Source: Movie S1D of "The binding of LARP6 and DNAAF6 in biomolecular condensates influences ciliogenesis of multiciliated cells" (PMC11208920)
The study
The authors use Xenopus laevis embryos, whose epidermis carries multiciliated cells with motile cilia, to test what the dynein assembly factor DNAAF6 and the RNA-associated protein LARP6 do in these cells. DNAAF6 is knocked down with an antisense morpholino (dnaaf6-MO).

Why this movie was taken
It is one of four bead-flow movies (S1A-D). From the order of conditions in the matching figure, this one is probably an embryo given dnaaf6-MO plus mRNA for human DNAAF6 Q171*, a patient mutant lacking the last 44 amino acids; the caption does not confirm this. The other conditions are control-MO, dnaaf6-MO alone, and dnaaf6-MO plus wild-type mRNA. A stage 26 embryo is held in a clay mould, and 10 µm latex beads stained with Sudan black are poured above its head. Imaging is through a dissecting microscope, with no fluorescent marker. Single panel. The methods give 15 to 20 pictures over 5 s; the timing of this file is not stated, and no scale bar is visible.

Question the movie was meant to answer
How do beads in the fluid near the embryo surface move, if at all, in this condition?

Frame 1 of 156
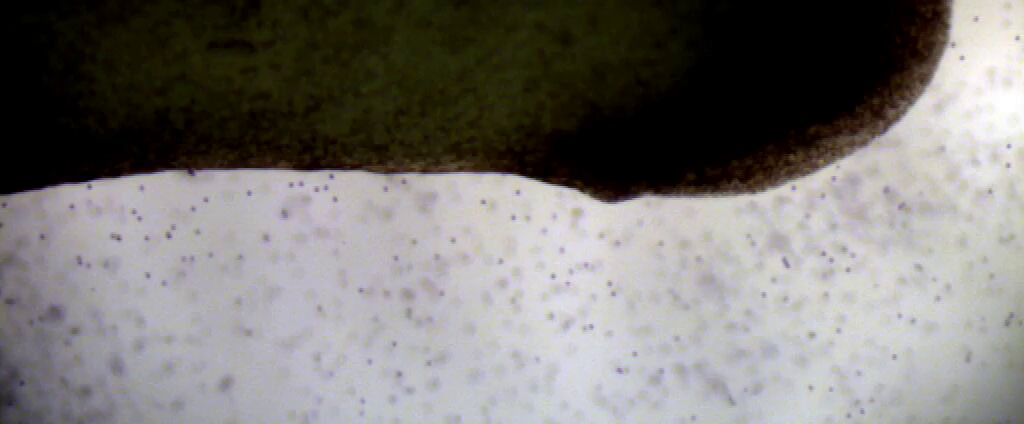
The embryo's epidermis is a ciliated pump, and here it is tested through the water it moves. In Xenopus at this stage, multiciliated cells are scattered among the mucus-secreting cells of the skin, each carrying a hundred or more cilia whose coordinated, polarised strokes normally sweep fluid from head to tail. The force comes from dynein arms on the axonemal microtubules. These arms are pre-assembled in the cytoplasm, where DNAAF6 works with chaperones, so losing it should leave cilia that may still form but beat poorly or not at all; most patients with DNAAF6 mutations, one of which is Q171*, have static cilia (PMC5309803). If this is the Q171* embryo, as the order of conditions suggests, the test is whether DNAAF6 lacking its last 44 residues can restore that pumping.

The opaque, pigmented embryo lies with an intact, smooth epidermal edge against the fluid, and one rounded end is in view. Which end it is cannot be settled from its outline. In the companion movie S1A, probably the control, beads beside a similarly placed embryo stream fast toward the rounded end, so by the head-to-tail rule it may be the tail. That stream is the reference for what working cilia would do here. The cilia are too fine to see, so the beads stand in for them; sharp and blurred ones occupy several depths. They form no obvious streaks or cleared layer along the skin, but a single frame cannot show whether the cilia are beating.

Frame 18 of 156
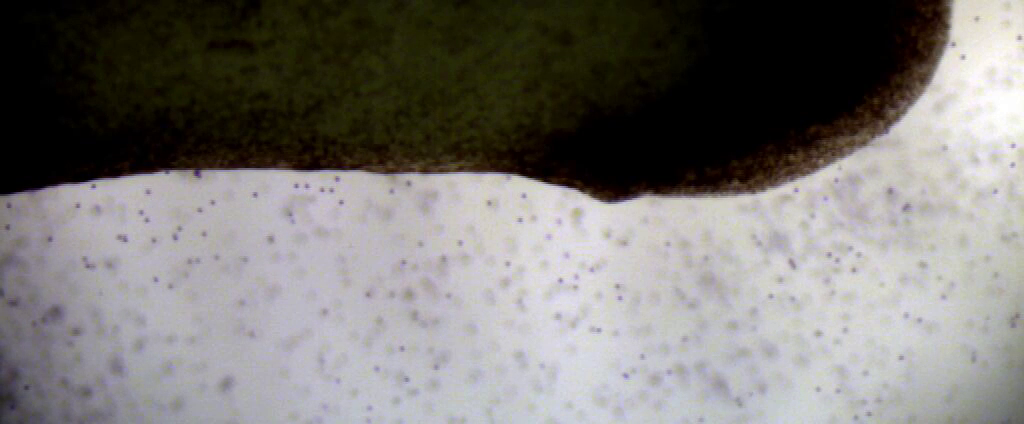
The epidermis shows no sign of driving a fast surface stream. The sharp beads along the flank creep toward the rounded end by about one bead diameter in three small steps. This is the direction in which beads stream in the probable control (S1A), so direction alone cannot exclude a feeble ciliary push. Pace and profile argue against strong pumping: near the mid-flank the S1A beads cover four to five bead diameters per step, more than ten times as far, and slow with distance from the skin, whereas here beads near the skin move no faster than those far out. Working cilia would be expected to move fluid fastest close to the epidermis, so this slow, shared motion is more likely bulk drift left from pouring the beads.

Flank beads keep their spacing while edging outward. Beads beside the rounded tip scarcely move, and many blurred beads stay put, so the drift is limited to some depths and regions. The embryo itself is still. If this is the Q171* condition, these first frames fit cilia with too little effective beating, as expected if truncated DNAAF6 fails to restore dynein-arm assembly, though bead motion cannot reveal the arms.

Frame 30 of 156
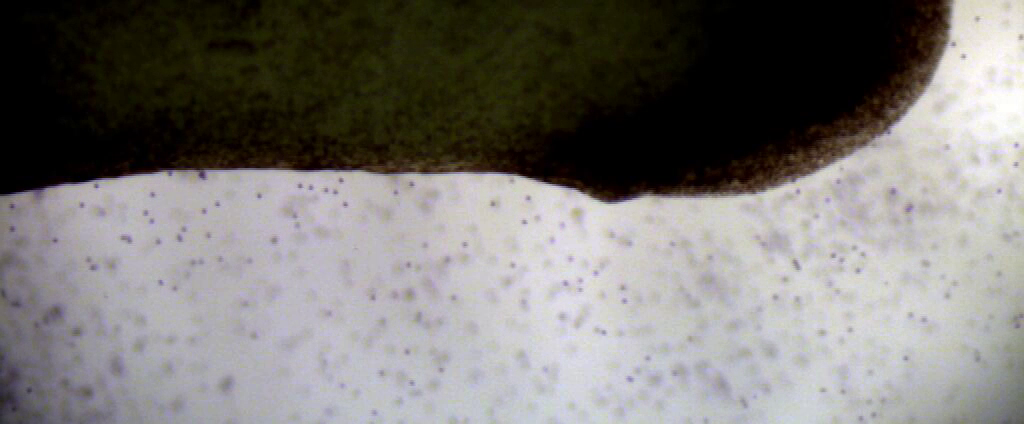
The epidermis still produces no recognisable surface stream. The sharp beads beside the flank continue toward the rounded end by about three-quarters of a bead diameter, keeping their spacing, while the most blurred beads and the embryo stay put. They move in small jumps, but all together with holds between, because the same picture is repeated in the file; these are not pulses of ciliary beating.

Single beads close to the flank on average travel slightly less than those farther out, while the dark bead at the skin edge moves slightly more. A thin layer driven by cilia should carry all near-skin beads ahead of the rest, so this gives no evidence for a push from the skin; the small differences could come from depth or from drag at a passive wall. Residual drift remains the likelier reading, consistent with little effective pumping, though not proof that the cilia are immotile.

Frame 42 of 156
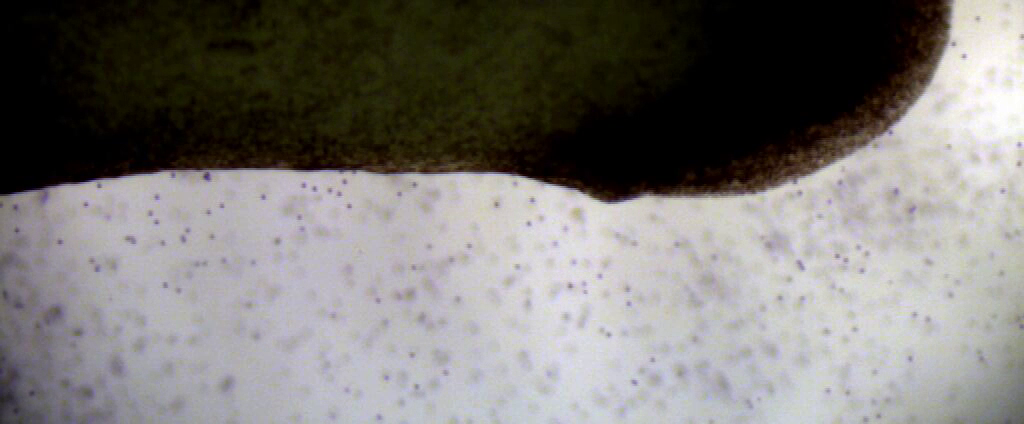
The epidermis still generates no fast surface current, and the fluid beside the flank keeps sliding slowly toward the rounded end. Sharp beads advance by about three-quarters of a bead diameter in two similar small steps and largely keep their arrangement, with the beads farther from the skin also edging outward. The pace is not clearly fading, so if this is drift left from pouring, it decays slowly; a gentle circulation in the dish would also fit.

The dark bead at the skin edge keeps pace with its sharp neighbours, and other beads close to the flank again move slightly less than those well away from it, the reverse of a cilia-driven profile. Displacement varies more with focus, since most blurred beads move less or hardly at all, suggesting a moving layer over slower or settled beads. Beads beside the rounded tip remain almost fixed. This fits weak or absent effective ciliary pumping, though it does not show whether individual cilia twitch.

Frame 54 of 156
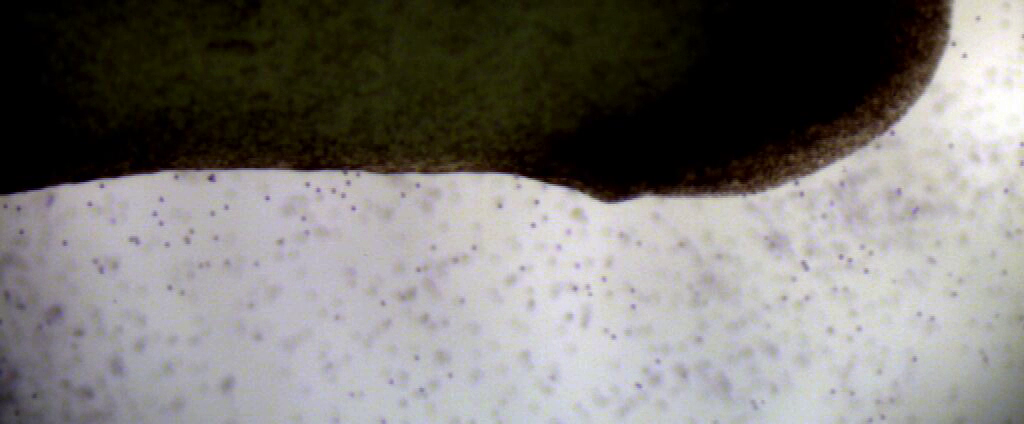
The epidermis still shows no active surface transport, and little has changed: sharp beads beside the flank slide toward the rounded end by about three-quarters of a bead diameter, in two similar small steps, with slight outward movement and nearly unchanged spacing. Because the step size has held almost constant since the last interval, a sustained slow current in the dish and slowly dying momentum from pouring both remain possible.

Beads close to the flank mostly move slightly less than those farther out, while the dark one at the skin edge moves slightly more, so no fast layer hugs the skin. A passive wall should slow the adjacent water, as most of these beads suggest, but they may sit above or below the embryo's widest edge, so their pace cannot measure flow at the ciliary surface. Most blurred beads barely shift, and beads beside the rounded tip still move least. The pattern remains consistent with weak or absent effective pumping, without showing whether individual cilia beat.

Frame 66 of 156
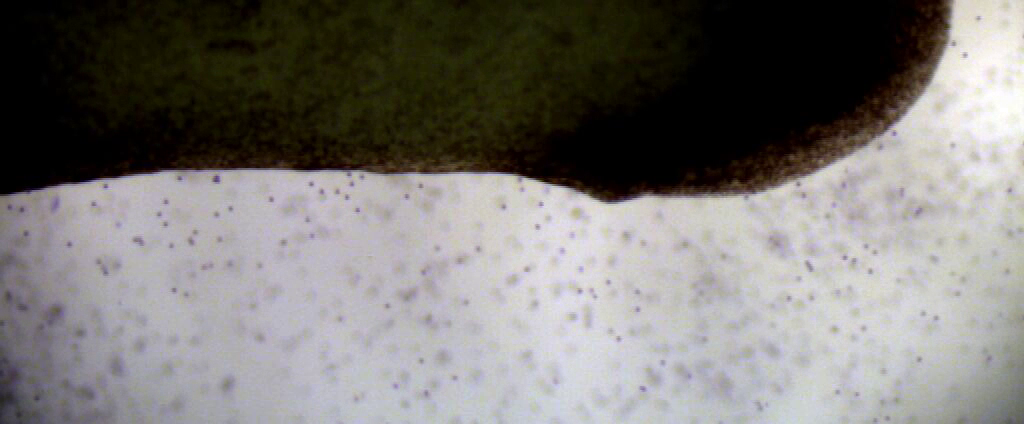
The system did not visibly change: the epidermis still drives no fast surface stream, and the sharp beads beside the flank slide about three-quarters of a bead diameter toward the rounded end, in two small steps like those before. The pace is nearly holding, so slow dish current and slowly fading momentum from pouring both remain plausible.

Sharp beads in the open water alongside the rounded end advance by a similar amount, nearly parallel to the flank. In S1A and S1C, probably the control and the wild-type rescue, beads at comparable places beside the flank travel several times farther per step near the skin than in open water; no such difference appears here. Near the flank the dark bead moves about a fifth farther than its sharp neighbours while single beads lag slightly, so the epidermis shows no continuous accelerating layer; the lag would fit drag from a passive wall, but uncertain depth makes this weak evidence. Beads against the rounded tip barely move, probably because they are in sheltered water or stuck. Effective ciliary pumping still appears weak or absent, whether the cilia are still or beating without coordination.

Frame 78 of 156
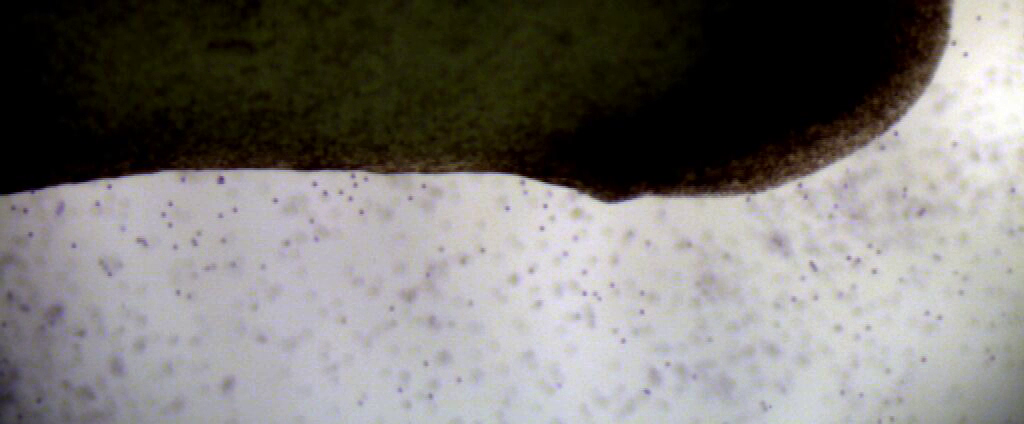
The system did not visibly change: the epidermis still drives no fast surface stream, and sharp beads beside the flank slide about two-thirds of a bead diameter toward the rounded end, again in two similar small steps. The steps are shorter than at the start by less than a tenth, too little to separate slow decay of pouring momentum from a sustained dish current, and the real time between frames is unknown.

At the flank edge, the dark bead moves slightly farther than its neighbours, while other near-skin beads lag somewhat. These beads slide almost parallel to the skin, while many sharp beads farther out also move slightly away from it. That pattern would fit the embryo acting as a passive obstacle that deflects water around its bulging rounded end, without help from cilia. Beads close to the rounded tip barely shift, so the skin there propels no detectable flow at their depth. Effective pumping still appears weak or absent; whether individual cilia twitch or are motionless remains unresolved.

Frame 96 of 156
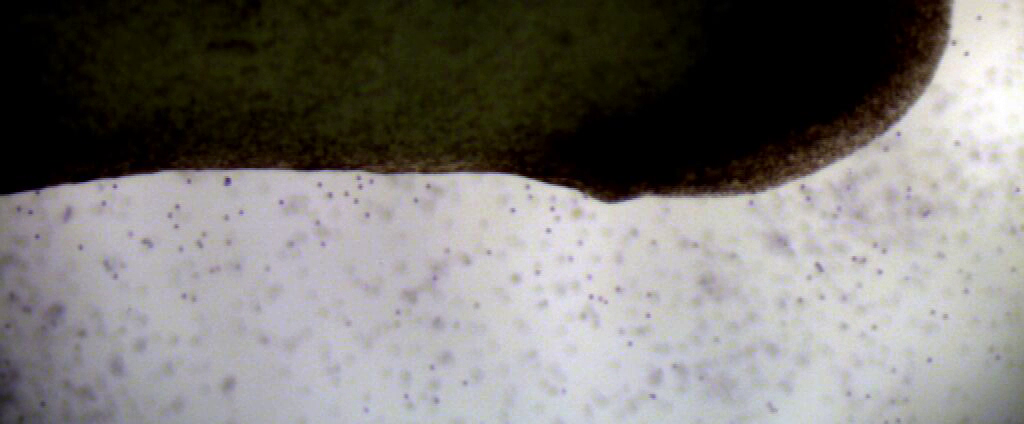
The epidermis still adds no fast surface stream, and the sharp beads beside the flank slide about one bead diameter toward the rounded end, in three small, similar steps. The larger displacement reflects a longer interval, so the slow current is not speeding up.

The regular steps allow a rough guess: if each is one original picture and the methods' three to four pictures per second apply, the beads drift at roughly 10 to 15 µm/s. In healthy Xenopus epidermis, beads near the skin are driven much faster, about 590 µm/s on average in one study (PMC12155070), and in the probable control here (S1A) they move more than ten times as far per step along the mid-flank. The beads at the flank edge keep about the pace of those just beyond or lag slightly, so no fast layer appears along the skin. One bead at the rounded margin shifts about half as far, while others around the tip barely move, as expected for passive water slowed near an obstacle. This still fits weak or absent effective pumping, but not proven immotility.

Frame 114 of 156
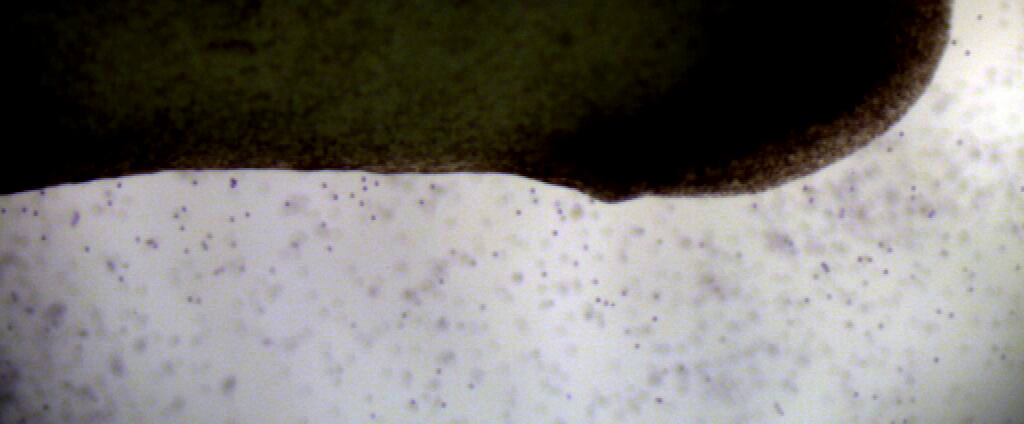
The epidermis still drives no fast surface stream, and the system did not visibly change: sharp beads beside the flank slide about one bead diameter toward the rounded end in three small, roughly similar steps, almost the same distance as over the last interval of equal length.

Sharp beads in open water off the step where the flank meets the rounded end travel about a tenth farther, and more outward, than those along the flank, as in earlier intervals. A passive body bulging into a current would deflect water this way. The dark object at the flank edge keeps pace with its neighbours; its uneven outline suggests a small clump, not the single bead I assumed. Beads against the rounded tip barely shift. Effective ciliary pumping still appears weak or absent, as expected if truncated DNAAF6 cannot support dynein-arm assembly, but this movie cannot separate motionless cilia from ineffective beating.

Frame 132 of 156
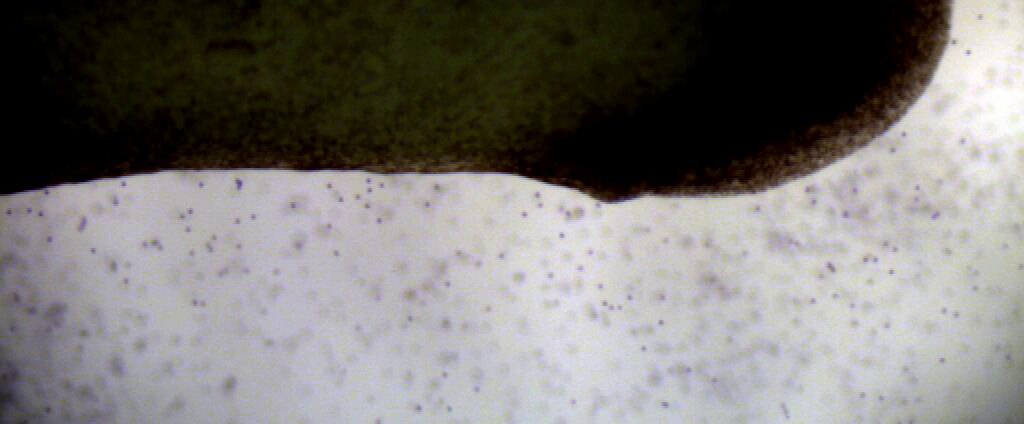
The epidermis still adds no fast surface stream, and the system did not visibly change. Sharp beads beside the flank slide about one bead diameter toward the rounded end in three similar steps, a few per cent less than in the two previous intervals of this length. The drift is fading very slowly, which gives some weight back to momentum left from pouring.

Next to the flank, one bead close to the skin follows its gentle curve, while a pair farther out moves forward and slightly away from the embryo. Water passing a passive, curved body would spread this way without any ciliary drive. The small clump at the skin edge keeps about the same pace as nearby beads. One bead at the rounded margin again shifts roughly half as far, and others near the tip stay put, probably in sheltered water or stuck.

This remains consistent with weak or absent effective pumping. If this is the Q171* embryo, it fits failed rescue of dynein-arm assembly, but the bead motion shows neither the arms nor whether the cilia are motionless.

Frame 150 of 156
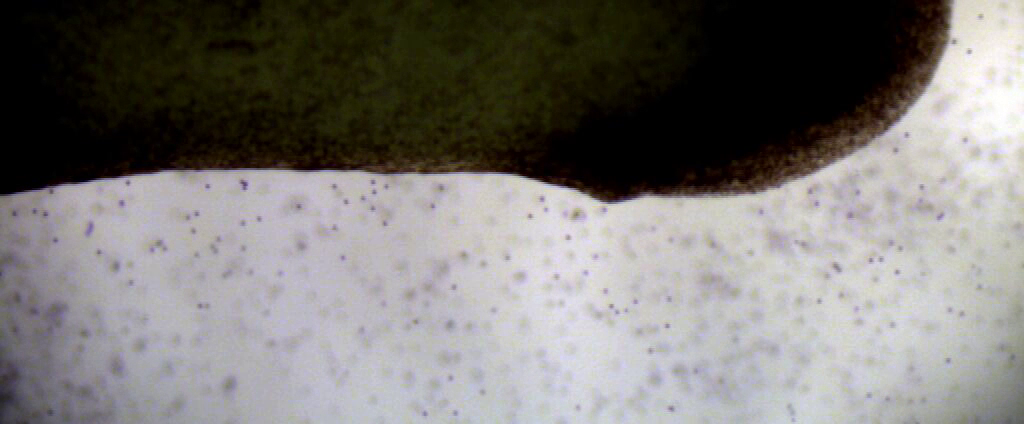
The epidermis still contributes no detectable surface stream. Sharp beads beside the flank slide a little under one bead diameter toward the rounded end in three similar steps, again slightly less than over the previous interval of equal length, so the drift continues while fading very slowly, as passive momentum would.

Water appears to follow the embryo's shape. A bead near the skin at the end of the flank farthest from the rounded end edges inward as the body curves away from it, whereas beads approaching the step into the rounded end move outward. Beads in open water off that step travel farther than those along the flank, as a passive bulge deflecting the current would make them do. The skin-edge clump keeps its neighbours' pace, the bead at the rounded margin moves about half as far, and those at the tip hardly move.

If this is the Q171* embryo, the result fits failed rescue of effective pumping, probably through poor dynein-arm assembly. The same slow, shared drift appears in S1B, probably the knockdown alone, whereas S1A and S1C, probably control and wild-type rescue, show fast flow near the flank. Direct imaging of cilia would still be needed to establish the mechanism.

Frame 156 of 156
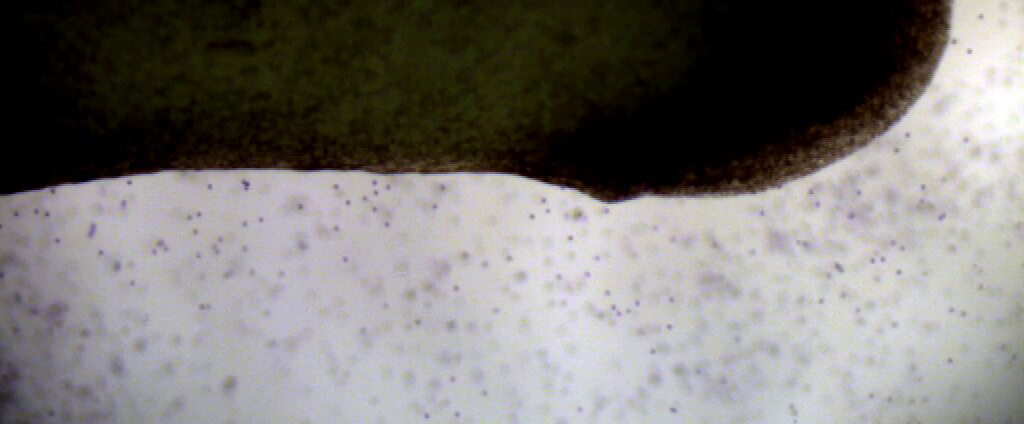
The epidermis ends the movie as it began, driving no detectable surface stream. Sharp beads beside the flank make one last small step of about a third of a bead diameter toward the rounded end. The skin-edge clump moves with them, and beads against the rounded tip stay essentially fixed.

Added up, the beads have drifted roughly nine diameters, slowing by about 15 per cent from start to end, without a fast layer along the skin. A slowly fading current past a passive body explains this better than ciliary pumping. One step per six frames means 27 original pictures, more than the methods' 15 to 20, so my earlier speed of 10 to 15 µm/s is only a rough guess.

If this is the Q171* embryo, the likely cause is that DNAAF6 without its last 44 residues cannot support dynein-arm assembly. Bead drift alone cannot separate still cilia from weak or uncoordinated beating, and because it runs the same way as the fast flow in S1A, a small ciliary contribution cannot be excluded.

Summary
Xenopus epidermal multiciliated cells normally pump water from head to tail. Dynein arms, pre-assembled in the cytoplasm with help from DNAAF6, bend the axonemes. Here the epidermis drove no recognisable surface stream from frame 1 to 156; real time is unknown. Sharp beads beside the flank instead drifted roughly nine diameters toward the rounded end, while most blurred beads moved little. This end may be the tail, since beads in S1A, probably the control, stream fast toward the rounded end of a similarly placed embryo; anatomy alone does not settle it.

The drift slowed by about 15 per cent overall, in every region where beads moved, including a fifth for the skin-edge clump, so momentum left from pouring is somewhat likelier than a sustained dish current. The clump also moved about two bead diameters out from the skin edge. At the rounded tip, the bead nearest the skin moved less than one diameter, its neighbour farther out about one and a half.

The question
Beads move slowly, together, toward the rounded end and slightly outward from the flank, about a third of a bead diameter per picture, with no fast layer along the skin. Frames 1, 42, 78, 114 and 156 show this. In S1A, beads near the mid-flank skin cover four to five diameters per picture and slow with distance; S1C, probably wild-type rescue, also shows fast flow near the flank. S1B, probably knockdown alone, shows the same slow drift in the same direction as here. So what distinguishes this embryo from the control is speed and profile, not direction. The movie answers the bead-motion question clearly for the focused layer, but only partly at the ciliary surface, because bead depth is uncertain. It supports weak or absent effective pumping. If this is the dnaaf6-MO plus Q171* embryo, that fits failed rescue, probably through poor dynein-arm assembly. It cannot establish condition, mechanism or ciliary immotility; that needs more embryos and direct imaging of cilia.

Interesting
1. Near the flank, beads move only slightly slower than far out, whereas in S1B near-skin beads move at less than half the far pace. Depth differences could explain this, or a feeble residual ciliary push offsetting wall drag. I have low confidence, with one embryo each. Depth-resolved bead tracking and high-speed imaging of cilia in both conditions would test it.

2. The drift fades slowly here and by a similar fraction in S1B. Decaying momentum from pouring would explain both. I am moderately confident of the slowing, less of its cause. Longer recordings after the water settles, with an empty mould and an immotile-cilia control, would test this.

3. The clump leaves the flank instead of staying attached. The surface mucus may not hold it firmly, or the clump may never have touched the skin. Deflected water or flow from another depth could carry it away. The separation is clear, but its meaning is uncertain; side-view imaging with labelled mucus would test contact.

